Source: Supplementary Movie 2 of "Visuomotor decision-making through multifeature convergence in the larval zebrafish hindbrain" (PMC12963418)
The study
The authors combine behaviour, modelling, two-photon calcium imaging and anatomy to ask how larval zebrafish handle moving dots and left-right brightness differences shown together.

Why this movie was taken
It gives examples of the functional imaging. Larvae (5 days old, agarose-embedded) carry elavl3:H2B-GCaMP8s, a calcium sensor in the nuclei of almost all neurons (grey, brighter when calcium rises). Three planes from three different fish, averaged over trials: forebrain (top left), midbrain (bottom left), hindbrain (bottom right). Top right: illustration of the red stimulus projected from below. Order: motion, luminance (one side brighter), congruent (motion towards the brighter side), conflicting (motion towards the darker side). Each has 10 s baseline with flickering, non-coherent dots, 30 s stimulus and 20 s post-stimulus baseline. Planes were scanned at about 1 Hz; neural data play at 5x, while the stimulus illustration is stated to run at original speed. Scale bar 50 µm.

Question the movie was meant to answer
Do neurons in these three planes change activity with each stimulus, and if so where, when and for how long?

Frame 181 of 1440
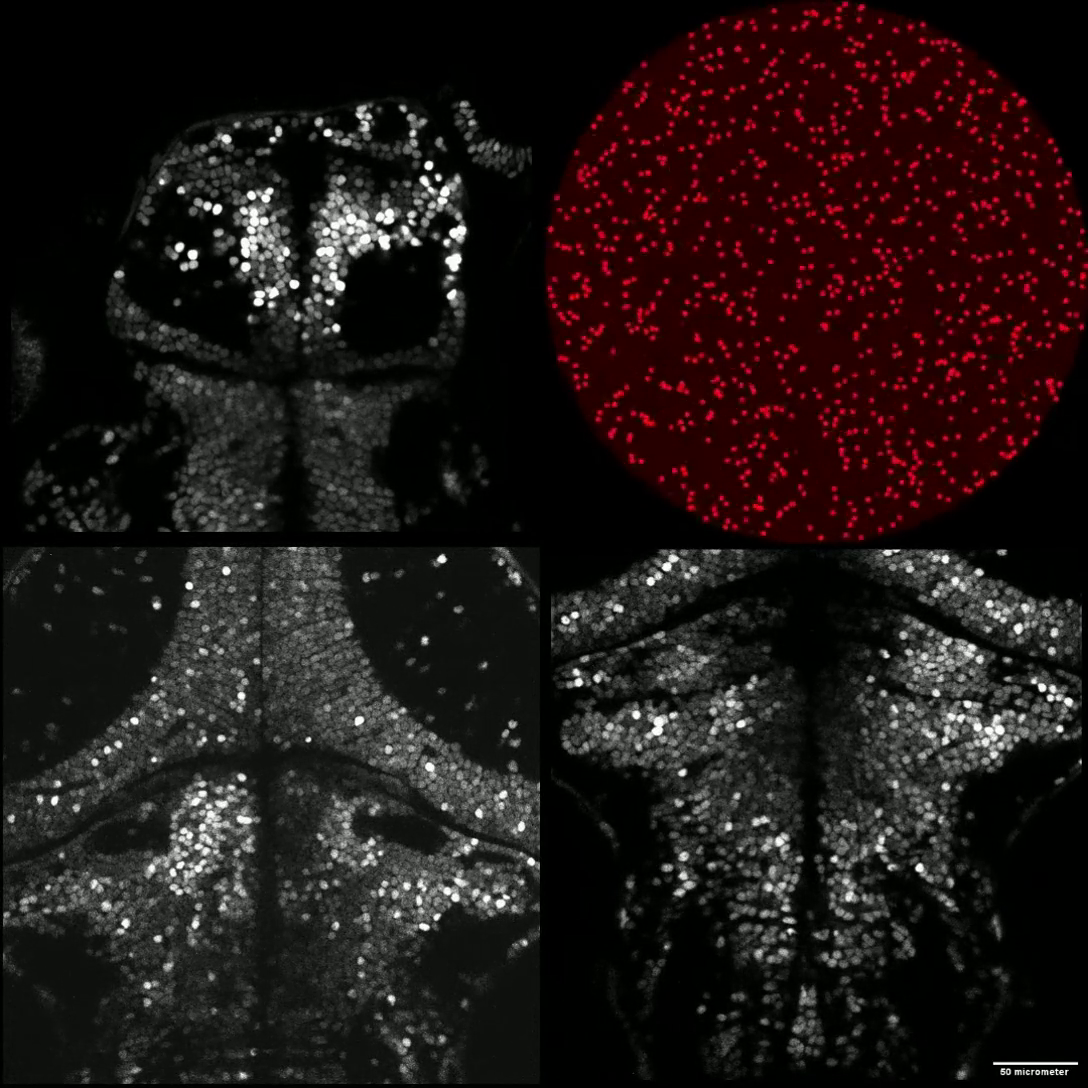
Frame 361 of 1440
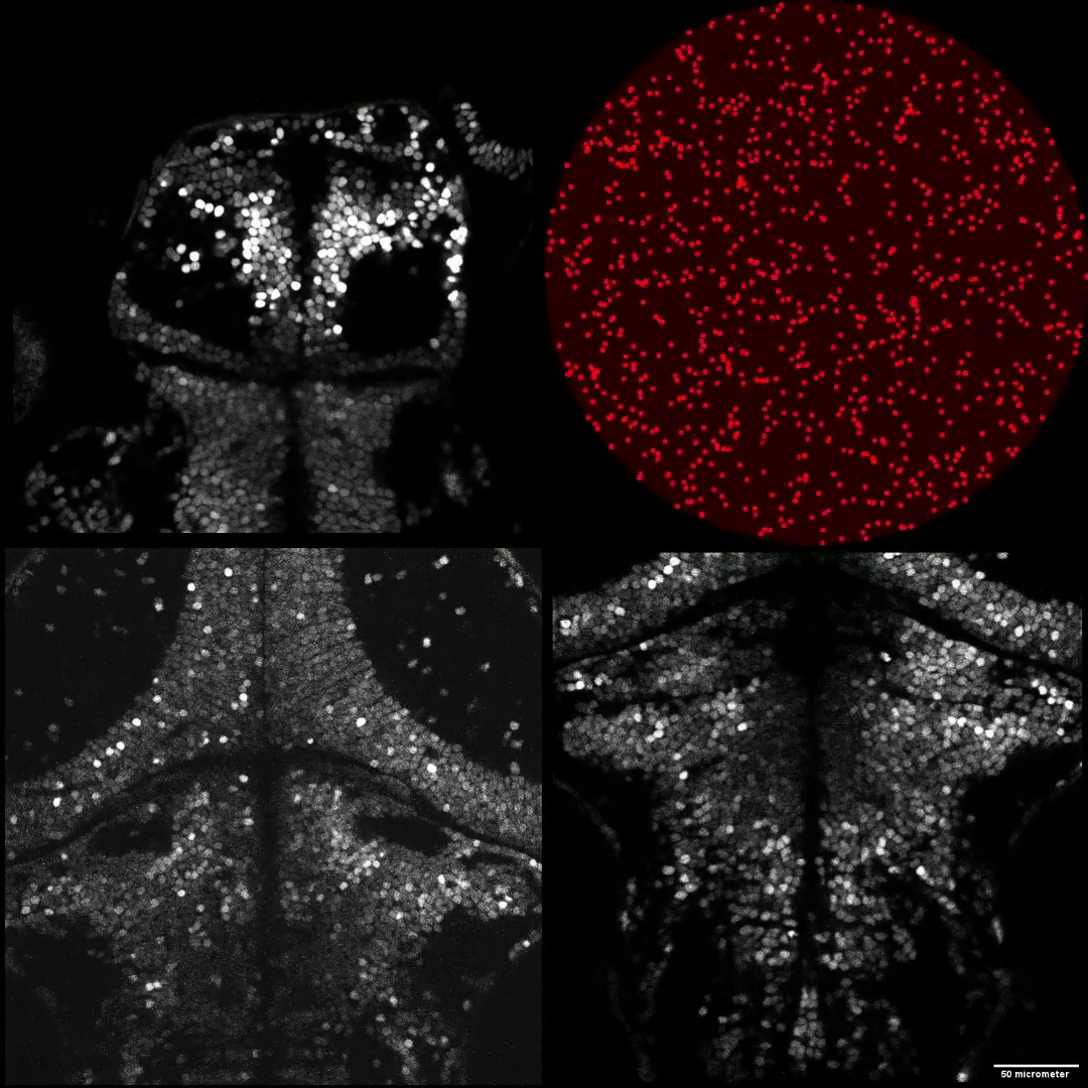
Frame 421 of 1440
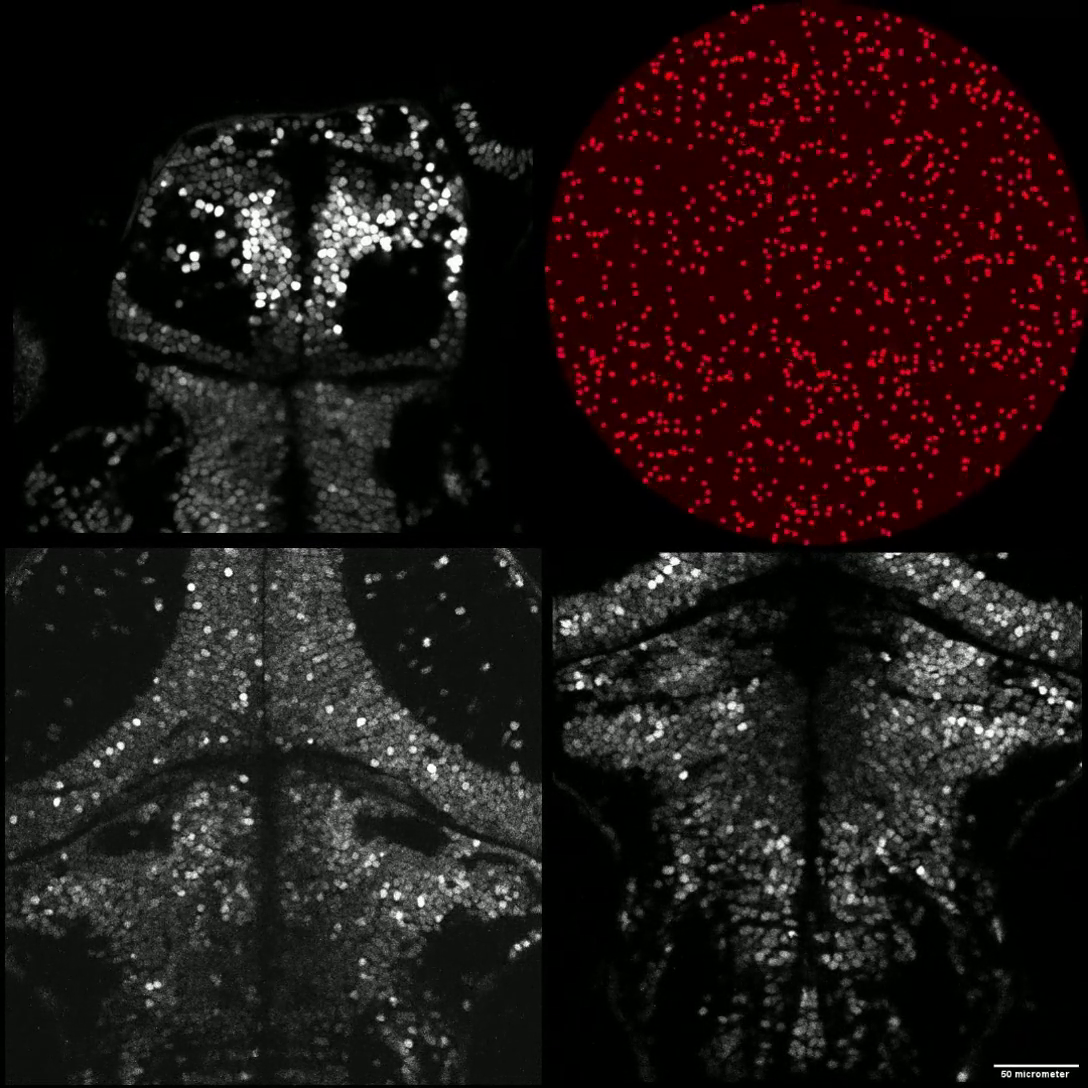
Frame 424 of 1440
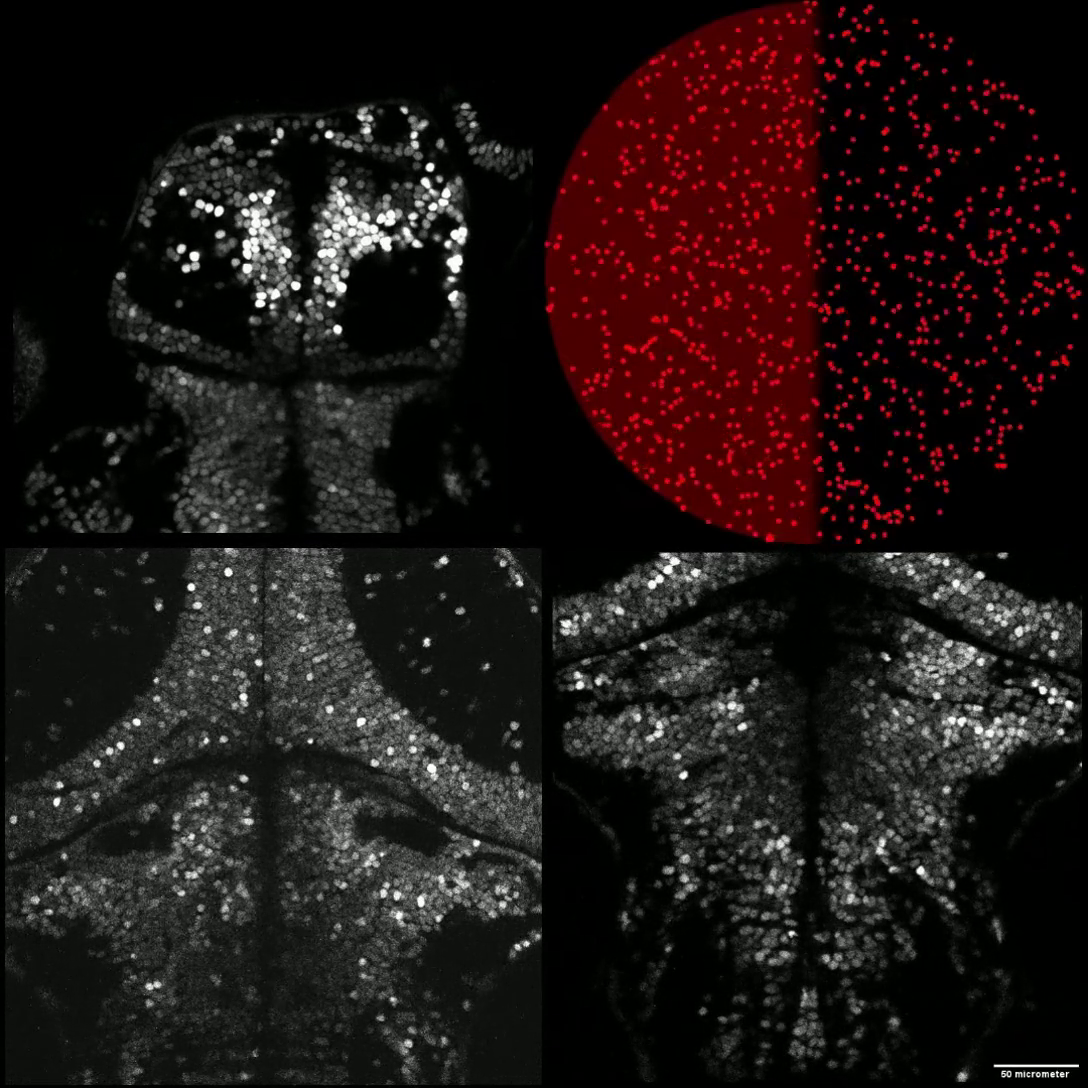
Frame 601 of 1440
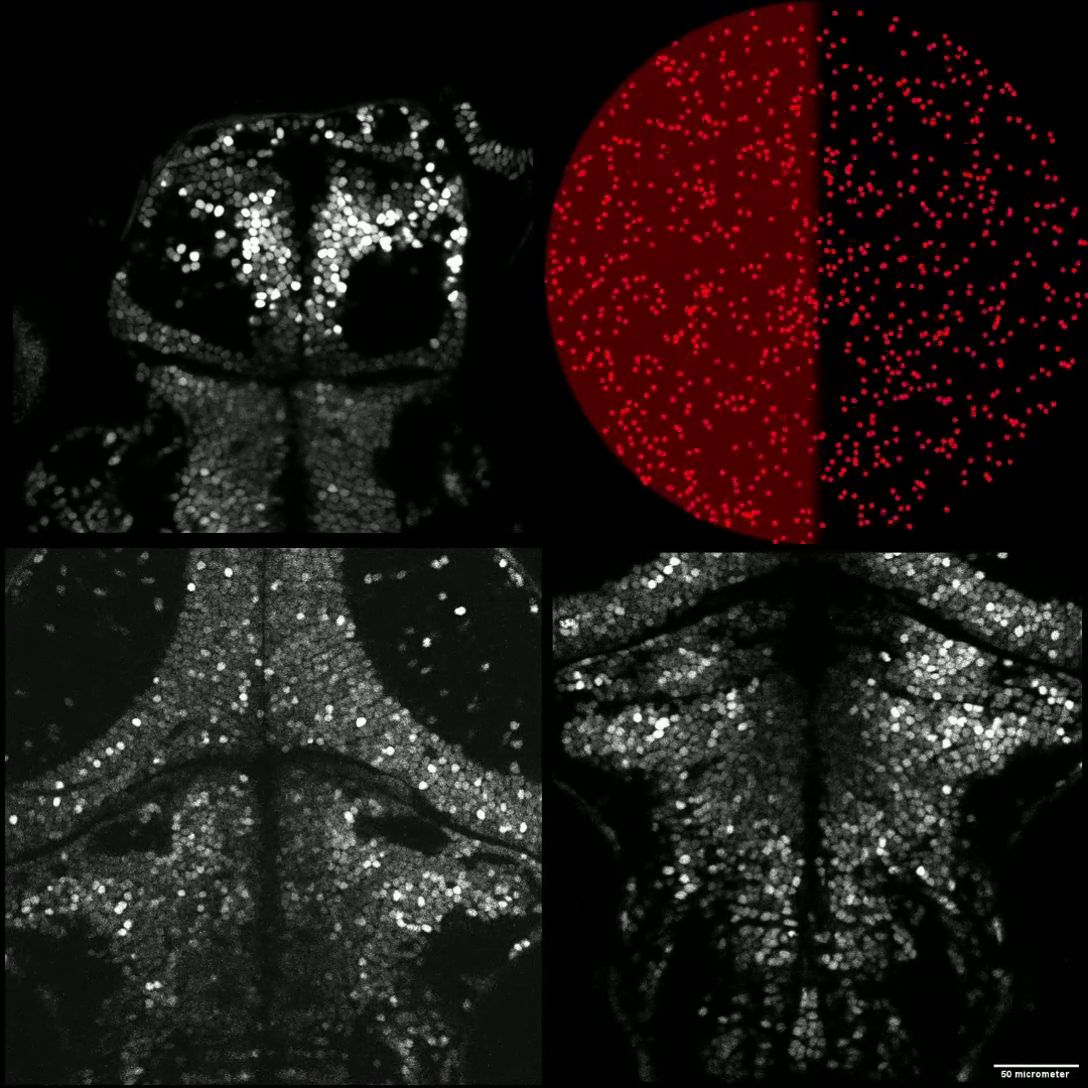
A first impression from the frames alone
Agreeing light gives the weakest medial motion response, and opposing light a stronger one. Seen: the same medial group rises to a sustained plateau in all three blocks with the same drift direction. The plateau is highest with motion alone, a little lower in conflict, and about a fifth below motion alone in the congruent block. The congruent rise is also slightly later (half-rise about 6-7 s versus about 5 s). In the contact sheets the congruent group looks sparser (frames 863-961) than the conflict group (1232-1321). The congruent and conflicting blocks both start with the opposite neuropil-bordering cluster brighter, so that shared pre-cue bias does not easily explain why congruent is lowest. Inference: simple addition of same-side luminance drive onto these cells predicts the reverse order. Either these cells carry motion before it is combined with luminance, or light on the same side weakens their drive, or saturation or trial noise sets the order.

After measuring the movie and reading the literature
Same-side light weakens some strong motion cells
In one larval zebrafish, 16 of the 17 hindbrain cells most strongly driven by leftward motion responded less when the left side was also bright than when the right side was bright, and three of them nearly stopped responding even though the two cues agreed; weaker cells did not show this.

The paper's account of larval zebrafish decisions is additive: light on the side towards which dots drift should help, and light on the other side should hurt. In one fish, strong motion cells of the left medial anterior hindbrain do the reverse.

What could not be tested comes first: no mirror direction, no second fish with enough such cells, no single trials for most cells, no matched dot contrast. Across 15 fish, Fig. 3f shows classified motion integrators about equally active in congruent and conflicting trials, which goes against a general rule.

What is seen: dots drift left in the motion, congruent and conflicting blocks alike. After shift correction, 62 medial nuclei average dF/F 0.76 for motion, 0.57 in conflict and 0.35 when the light agrees. The order holds in raw plateaus and in dim cells, and the congruent rise is about 2 s later. So the reader's observation stands for the group mean.

It is not uniform. Motion beats congruent in 37 of 44 responders, but conflict beats congruent in 26. Of the 17 cells with motion responses above 1, 16 prefer conflict (one of these a near-tie); of the other 27 only 10 do. Without the ten strongest the difference is gone (16/34, p = 0.23). Three of the 17 keep under 15% of their motion response in congruent trials.

The movie cannot exclude noise from six or seven trials. Fig. 3c appears to show the same plane. Its cell 6, near a strong movie nucleus, responds in 7/7 conflict, 6/6 motion and 1/8 congruent trials, read by eye (p = 0.0014). Noise is unlikely for that one cell, which the authors picked as an example.

The cause is untested. Dots of equal brightness have lower contrast on the bright half of the illustration, so cells weighted to the left field would lose drive in congruent trials. But conflict gives the left half the best contrast and still falls below motion alone in 33 of 44 cells. Inhibition by same-side light is the newer reading; luminance alone changes these cells by only -0.06 and predicts the effect weakly. I favour contrast, a little under two to one. Winner-takes-all cells in Supp. Fig. 4d behave the opposite way. The paper plots the pattern in one example cell and does not discuss it in the passages I read; what is added here is the count in one fish.

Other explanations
1. Trial noise from few repeats (6-7 on average): about 20% for the strong cells; likely enough for the X-C order in weaker cells, where X > C holds in only 10/27. Against: cell 6 single trials; coherent M-X pattern. 2. Registration, scaling, saturation, baseline: under 5%; shifts corrected, order holds in raw plateaus and dim cells. 3. Pre-stimulus bias of the opposite cluster: its baseline is 85 before C and 87 before X against 75 and 70 for M and L, so it does not separate C from X. 4. Purely pre-combination motion cells: predict M = C = X; disagree with the strong cells, not excluded for weaker ones (C 0.43, X 0.50 without the top 10, M 0.68). 5. Additive same-side drive: predicts C > X; the reverse is seen in strong cells. 6. Winner-takes-all motion cells: Supp. Fig. 4d shows response to congruent and motion alone but not conflict, the reverse. 7. Eye movement or behavioural state: not measured, not excluded.

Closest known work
PMC12963418 (source) is the only paper opened and the nearest: Fig. 3c cell 6 already plots the preference on single trials, and Fig. 3f the motion-alone maximum. Left as new: naming the pattern and counting it in the movie (16/17 strong cells, 10/27 weaker). Found by search only, not opened: PMC5608914 (hindbrain phototaxis circuit), PMC8334359 and PMC6441171 (pretectal optic flow, binocular combination), PMC6565362 (modelled congruent and opposite visual-vestibular neurons, the same general idea of cells preferring disagreeing cues). One planned search, on luminance background and motion responses in zebrafish, could not run, so the literature check is incomplete.

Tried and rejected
Results against or neutral: X > C in only 26/44 responders, 10/27 of those with M at or below 1, and 16/34 without the top 10 (p 0.23). A strict 'M and X, not C' class holds 2 medial nuclei against 0 for 'M and C, not X'; outside the region 4 against 1 of 750: a continuum, not a class. Hindbrain fish, left side: C 0.29, X 0.37 in 18 nuclei and 0.40 against 0.40 in the 8 at the stricter cut; 'M and X, not C' 5 against 2; only 4 nuclei with responses in all three blocks show X 0.69 over C 0.30. Forebrain fish: left 0 against 1. Luminance-alone response predicts the index weakly (r -0.24; onset r -0.30); position weakly (r 0.24 and -0.21). Mirror test impossible: movie shows leftward drift only; Fig. 3c has one b trial and no h trial. I withdrew my earlier point that the paper's classifier would leave these cells out: the two neighbours measure C 0.37 and 0.28 here, above its 0.2 activity threshold, so they may well pass.

